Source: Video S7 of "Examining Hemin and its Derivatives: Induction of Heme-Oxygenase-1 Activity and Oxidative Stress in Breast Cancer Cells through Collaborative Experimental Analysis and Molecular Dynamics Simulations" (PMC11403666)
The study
The authors compare hemin (an iron(III)-porphyrin) with two conjugates, hemin-tyrosine (H-Tyros) and hemin-styrene (H-Styr), in cultured MDA-MB-231 triple-negative human breast cancer cells. They test cell migration, heme oxygenase-1, apoptosis markers, mitochondrial function and reactive oxygen species, and model compound binding to the enzyme.

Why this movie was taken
It is one of a set of scratch (gap) assays with untreated cells and cells given 4 or 8 µM of each compound. This one is 8 µM H-Tyros in serum-free medium. Cells were seeded around a silicone insert, removed after 24 h to leave a cell-free gap (the dark vertical band). Single greyscale panel from an IncuCyte live imager; no fluorescent marker is described for this assay. One image per hour; printed clock from 0 h to 23 h in the usable frames. Field 2.75 x 2.44 mm; scale bar 800 µm.

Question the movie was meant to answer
How do the cells and the area of the gap behave over about a day in the presence of this compound?

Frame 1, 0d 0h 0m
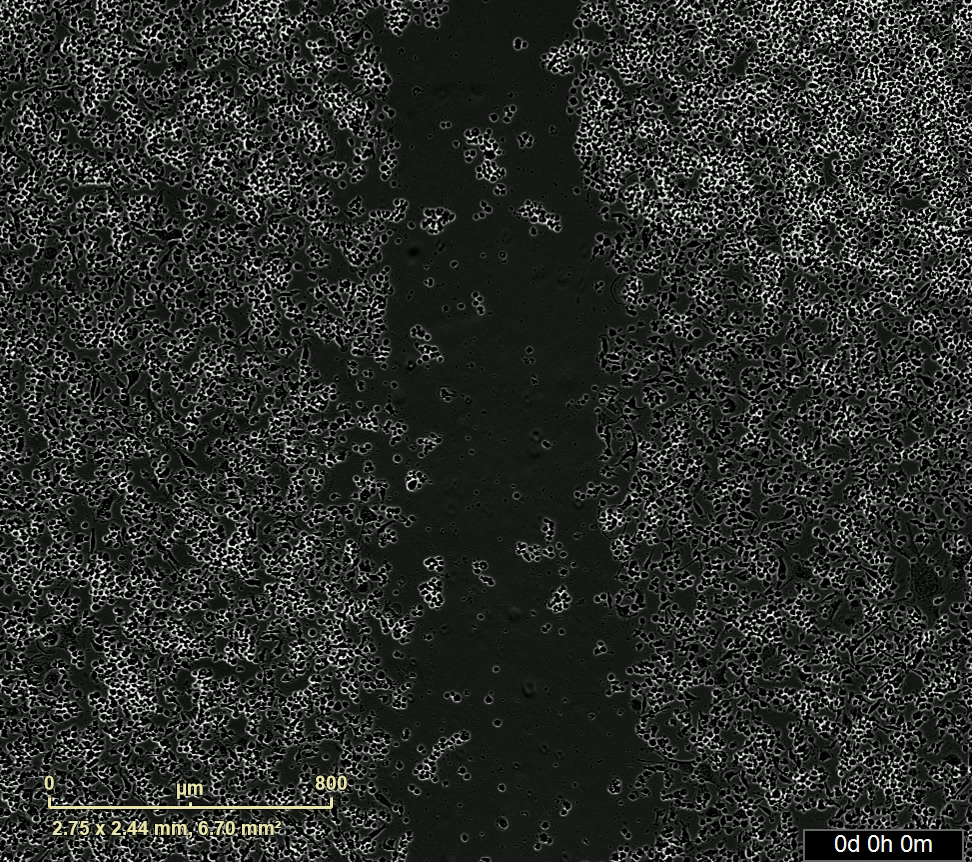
MDA-MB-231 cells are mesenchymal-like, triple-negative breast cancer cells that normally spread into spindles and crawl. Actin pushes out a lamellipodium at the front, integrins grip the substrate, and myosin pulls up the rear. Because they hold weakly to one another, they usually enter a gap as loose individuals rather than as a sealed sheet. Serum-free medium removes growth factors and limits proliferation, so closure should depend mainly on migration. The experiment asks whether H-Tyros, whose heme-like core could affect heme oxygenase-1, redox balance and mitochondria, alters that movement or the cells' survival.

At the start, two dense populations face each other across a bare strip about 550 µm wide at mid-height and nearer 600 µm low down, where the right margin is sparse and ragged. Most cells are compact, round and strongly refractile, often crowded into clumps. Only a minority are flat or spindle-shaped, so few cells yet have the shape for crawling. Isolated round cells and clusters lie inside the gap; they are probably cells dislodged when the insert came out, rather than migrants. The rounding could reflect overcrowding, weak attachment, handling or serum withdrawal, or early toxicity. The untreated dish of the same series also starts mostly round, which makes a drug effect the less likely reading, and round cells are not necessarily dead.

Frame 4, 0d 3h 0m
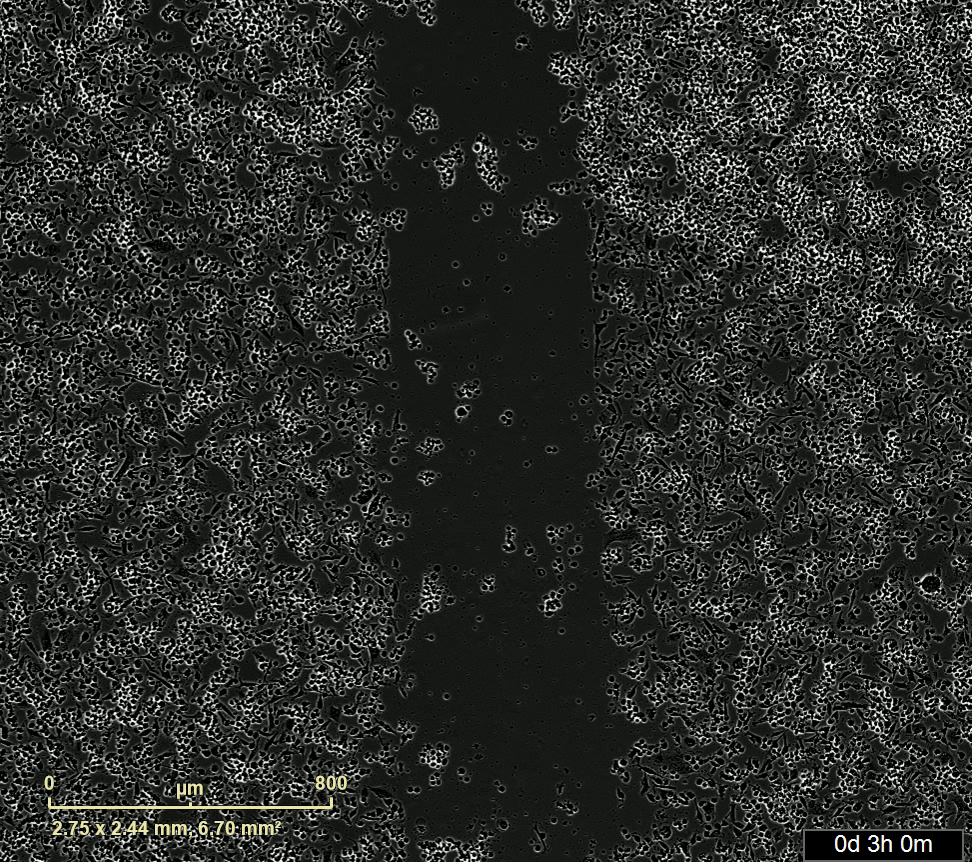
Some MDA-MB-231 cells are now flat and elongated, and the first part of the margin to move is the one that was sparse. Spindles are more numerous in the thinner regions on both sides, while dense areas remain round and clumped. These cells are probably rebuilding adhesions and polarising their actin, which argues against early toxicity halting the whole population. Alternatively, loose round cells may be shifting off an adherent layer and exposing spindles already there. The small clearings opening between clumps fit either explanation.

The ragged lower right margin has filled in by about 50 µm, through spreading, resettling of loose cells, or both. At mid-height the gap has hardly changed, at about 545 µm. There several long cells lie parallel to the edge rather than pointing inward, perhaps guided by a trace of the insert. Clusters inside the gap shift and regroup from hour to hour while staying round, some by 100 µm or more, which fits weakly attached cells drifting and sticking together better than crawling. The untreated dish narrows only slightly in its first 3 h too, so the slow start is not specific to H-Tyros.

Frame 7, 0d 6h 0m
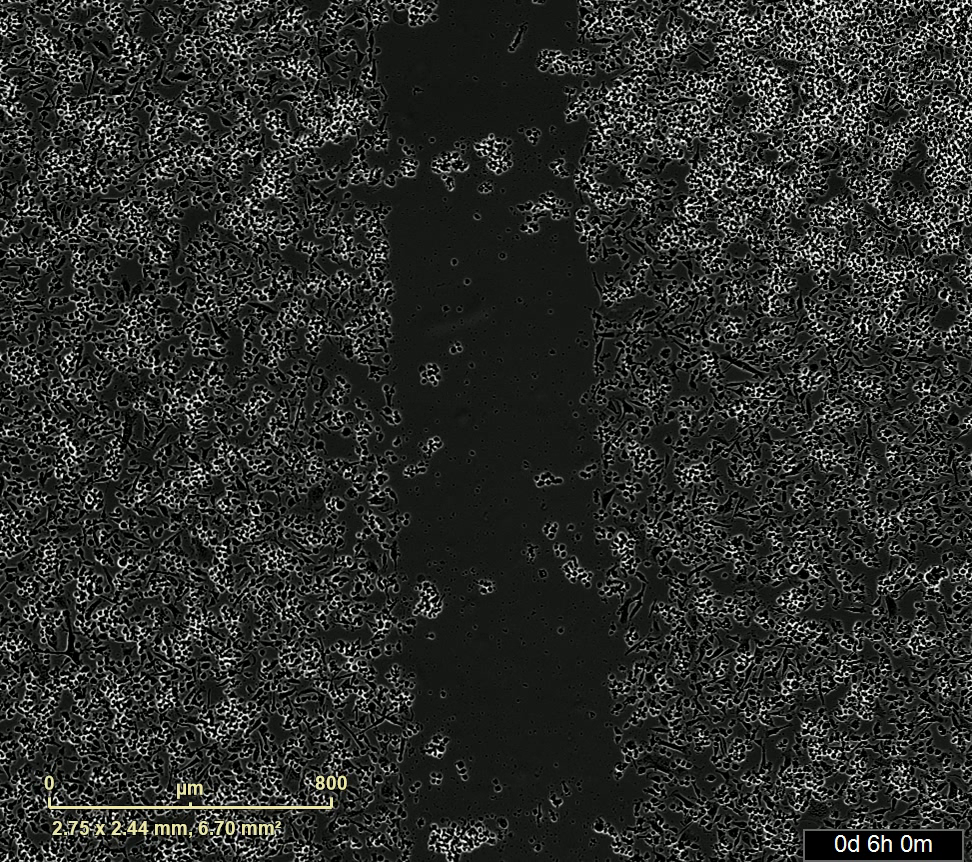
MDA-MB-231 cells are still spreading and rearranging within the two populations, and the margins creep only slightly: the gap is about 540 µm wide at mid-height, roughly 15 µm less than at the start, while the lower and upper parts of the right margin have filled in by 40–65 µm. Long spindles are more conspicuous in the sparser areas and beside the right-hand margin, while the upper right stays packed with round cells. Clearings between clumps shift and reshape, so there is much movement with little net direction into the gap. Local open space may be absorbing much of the early crawling.

One isolated cell in the upper gap gives clearer evidence of spreading. It was compact at 3 h, began to lengthen by 4–5 h and is elongated by 6 h at nearly the same place, so at least some cells in the gap can attach and polarise despite H-Tyros. Most neighbours stay round; several small mid-gap clusters have moved or disappeared, consistent with weak attachment and cell-cell sticking. Cell death is not established. The untreated margins have advanced somewhat further by now, but its gap began narrower, so a drug-specific delay is only a possibility.

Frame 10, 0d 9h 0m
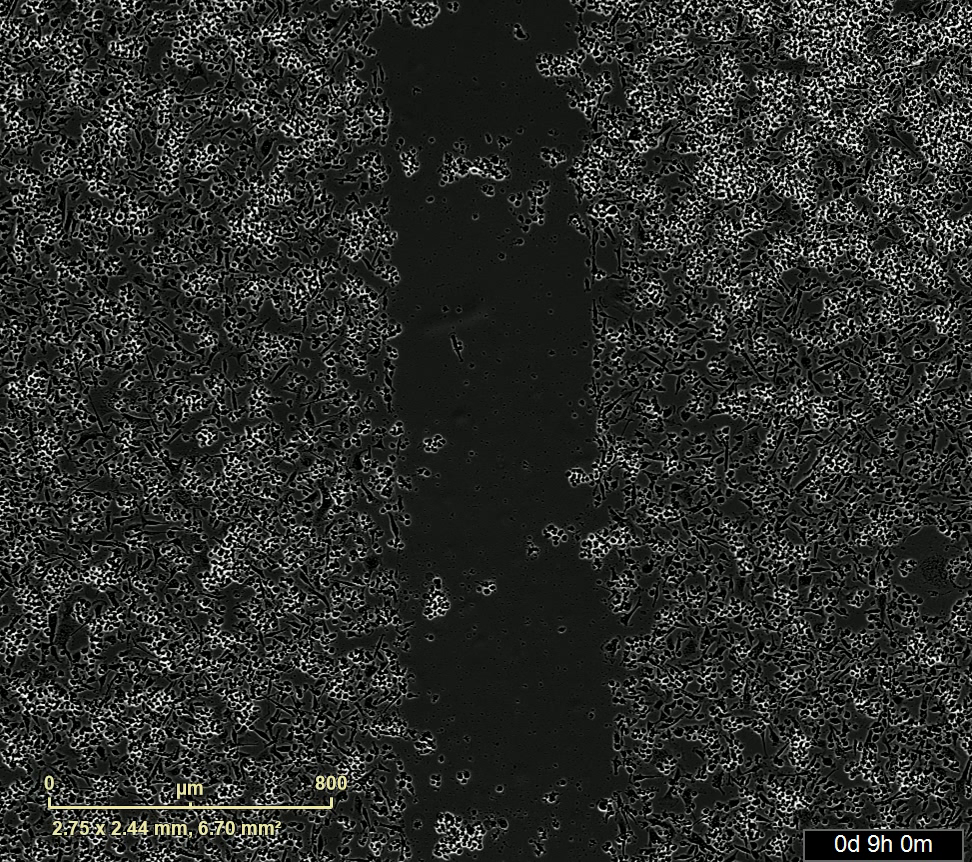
The MDA-MB-231 cells keep changing shape and rearranging locally, while the margins edge inward slowly: the gap is about 525 µm wide at mid-height, and the lower right margin now stands about 75 µm inside its starting line and is straighter. Spindles show more clearly between the round clumps on the right, and more long cells line both margins. Most of these run along the edge, so their polarity is not turned toward open substrate. Spindles lie along the margins of the untreated dish as well, so this alignment does not need H-Tyros.

Adhesion in the gap looks reversible. The isolated cell that had elongated by 6 h was compact again by 7 h and has stayed so, which tempers the earlier evidence of stable spreading. Meanwhile a small compact pair in the upper-middle gap gave way to a spindle by 8 h, while the cluster beside it disappeared, probably by detaching. Two clusters near the right margin moved outward and reached the cells there, through drift or cell-cell pulling. Cells can still remodel actin and adhesions; serum withdrawal, the surface or H-Tyros could each limit how long they hold.

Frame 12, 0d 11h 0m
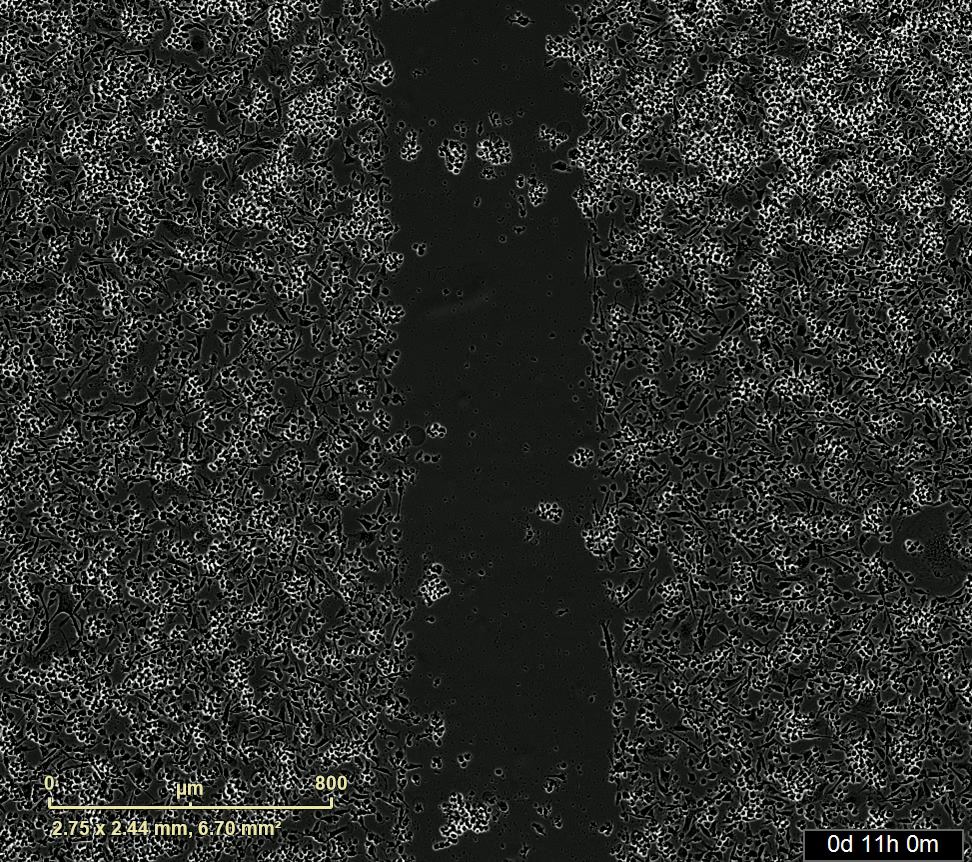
The MDA-MB-231 cells remain motile within both populations, but they still do not invade in numbers: the gap is about 515 µm wide at mid-height, almost unchanged since 9 h. On the right, round clumps keep rearranging and more spindles are visible between them. Long cells are now clearer along the upper and lower right margin, lying parallel to the edge, so most elongation is still not steered into the open space.

Inside the gap, attachment both fails and recovers. The lone spindle that had appeared by 8 h rounded up by 10 h and was gone by 11 h, probably because its adhesions released and it floated away. By contrast, the cell near the top that elongated at 6 h and then rounded has spread again by 10 h, with short processes, and is still spread at 11 h. A compact cell now also stands just off the upper right margin. The broad upper row of round cells pulled apart between 10 and 11 h into two compact clusters, suggesting cells there hold each other better than the substrate. Rounding and loss could also reflect death, which contrast alone cannot show.

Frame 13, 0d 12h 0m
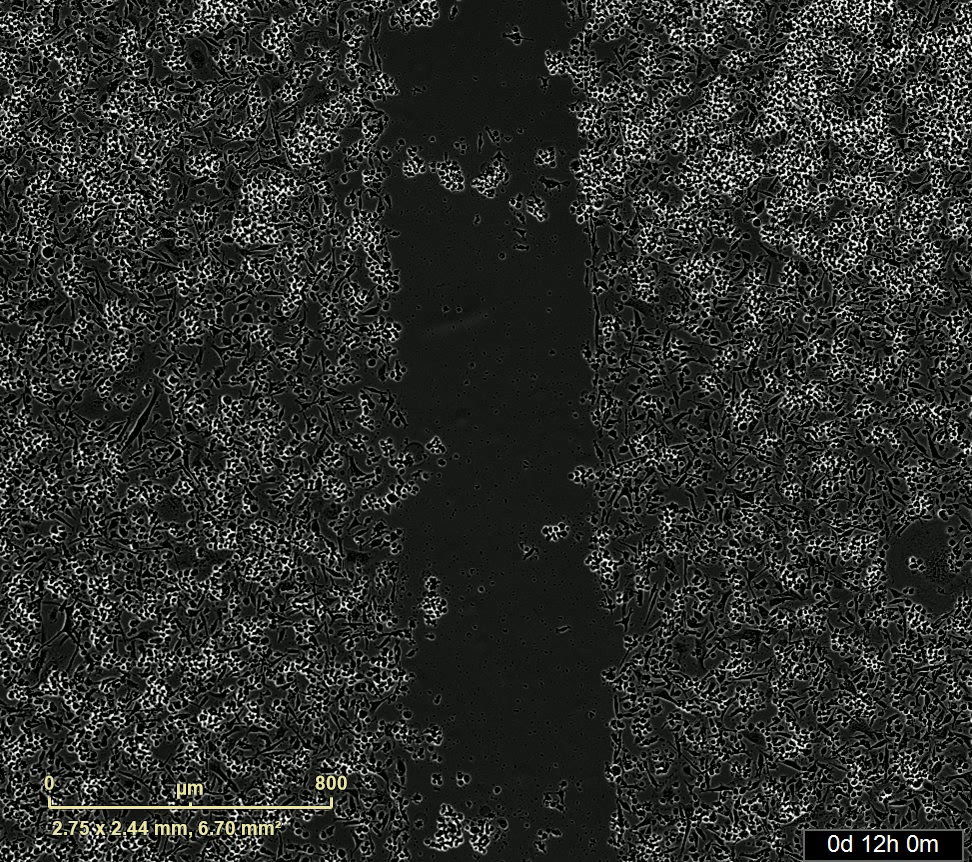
The MDA-MB-231 cells keep remodelling inside the two populations without turning that activity into gap closure: mid-height width is still about 515 µm. One cell is an exception. The compact cell standing just off the upper right margin an hour ago has spread into a spindle roughly 90 µm long that reaches into the gap, so a cell can leave the edge and polarise inward in 8 µM H-Tyros. The cell near the top of the gap also stays spread. On the right, round cells regroup around small clearings where flat, angular cells are visible. On the left, long oblique spindles occupy the place where a branched cell lay an hour ago, so actin and adhesions still reorganise quickly. Along the upper right margin, spindles form a nearly continuous line parallel to the edge.

Most gap clusters moved down together with the margins and the right-hand clearing, by about 50 µm, so this is a field shift rather than migration. Allowing for it, they largely hold their places, although the small lower-middle cluster has loosened. Clusters of round cells therefore attach or stick well enough to stay put, yet rarely spread.

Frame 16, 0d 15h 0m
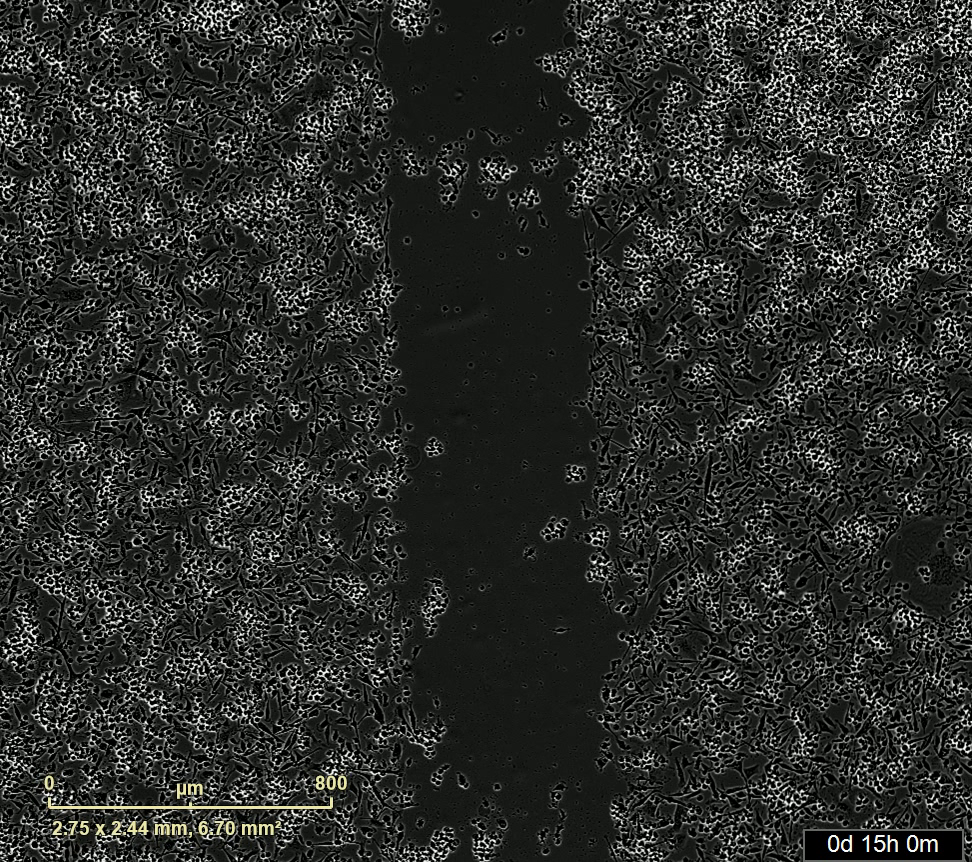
The MDA-MB-231 cells are still spreading and regrouping behind the margins, and the gap remains about 510 µm wide at mid-height. Just inside the upper right margin, round clumps part to leave a clearing by 13 h, and triangular and long spindle cells occupy it through 15 h. These cells have enough actin remodelling and adhesion to spread on local free surface, although the clumps may simply have uncovered them. Farther right, round cells gather into broader clumps and an oblique band, probably through cell-cell sticking.

Entry into the gap is tried and lost. The spindle that had left the upper right margin branches at 13 h and is about 100 µm long at 14 h, but by 15 h only a round cell sits at the edge beside its place; it has probably released its front and retracted. Two smaller spread cells in the upper gap do keep their grip throughout, and the topmost shifts slowly toward the left. Near the right margin a docked cluster has come away again. The large bottom cluster splits in two by 13 h, and its left half becomes linked to the left population by 14 h. Continued spreading argues against general loss of motility, but cannot show whether H-Tyros slows invasion.

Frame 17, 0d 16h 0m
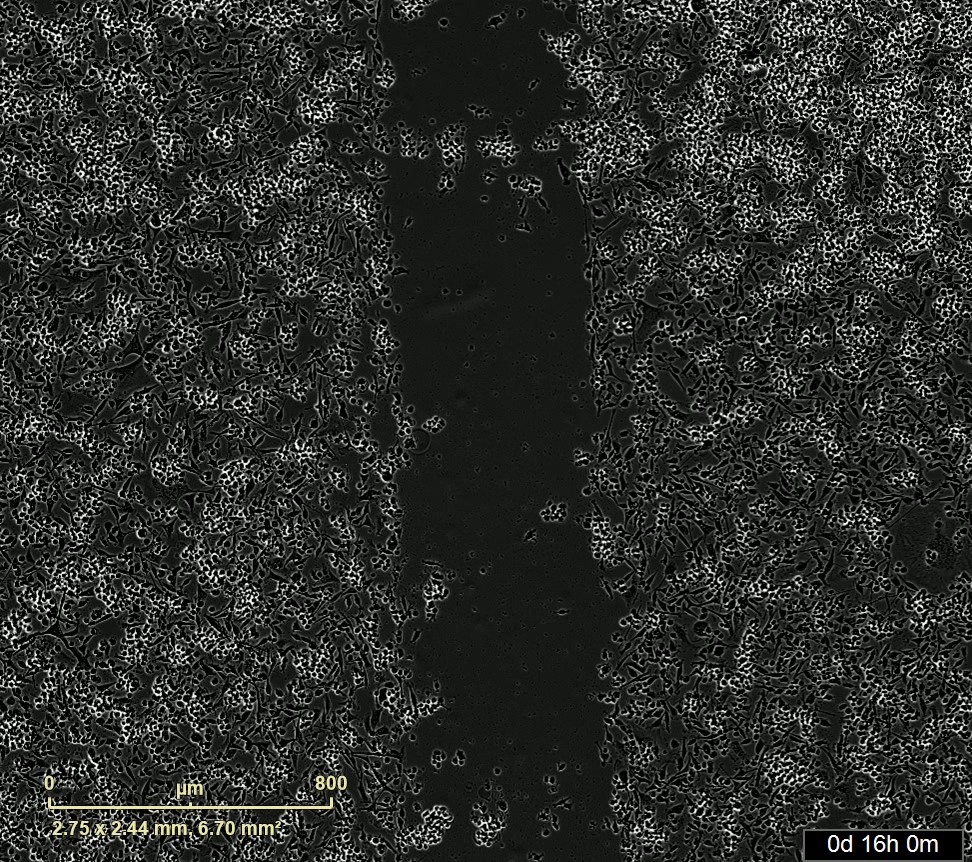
Single MDA-MB-231 cells are starting to leave the margins, although the gap stays about 510 µm wide at mid-height. On the upper left edge, a short spindle now points into the gap just clear of a round clump, and a dark spindle stands off the upper right margin where another had withdrawn by 15 h. Both probably have a leading protrusion anchored on bare substrate. Behind the margins, round clumps on the left have regrouped around small clearings. There, the branched cell seen an hour ago now shows a broad, flat, triangular body, so it has either spread its lamella or lost the round cells covering it. The clearing behind the upper right margin is still open, with fewer spindles in it and a long thin cell lying across it.

The margins remain unstable. The long spindle along the upper left edge is no longer recognisable, probably because it retracted, and a clearing has opened just behind the mid-left edge. The gap clusters' shared upward displacement is a field shift; relative to each other they hardly move. Individuals can thus enter the gap while the populations do not.

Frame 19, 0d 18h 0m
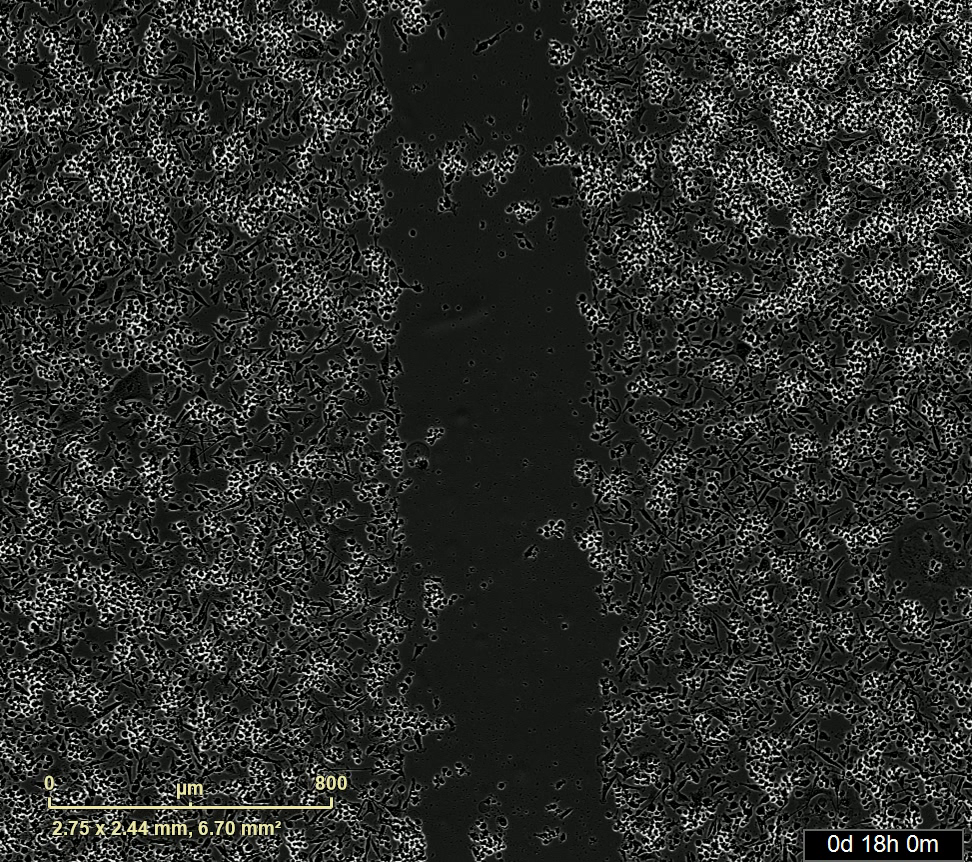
The MDA-MB-231 cells keep remodelling locally but the populations make no sustained advance, and the gap is still about 510–520 µm wide at mid-height. The long spindles lining the upper right edge persist to 17 h, but by 18 h they are largely replaced by short, compact cells. They have probably released their adhesions and retracted, unless round cells now cover them. Just behind that edge, the round layer has parted again, as expected if it is loosely held.

Within the gap, the cell near the top that has stayed spread since about 10 h draws out into a spindle about 125 µm long and has shifted steadily leftward, so attachment and directed crawling can both persist in H-Tyros. The inward-pointing cell on the upper left edge also holds, its tip now roughly 60–70 µm beyond the margin. One upper cluster loosens into a chain, while a small cluster near the right margin becomes joined to the population there by a tongue of round cells. At the bottom left, a cluster moves roughly 70 µm outward to merge with the population, perhaps pulled by neighbours or drifting. Round cells stick to each other readily; only a few individuals crawl.

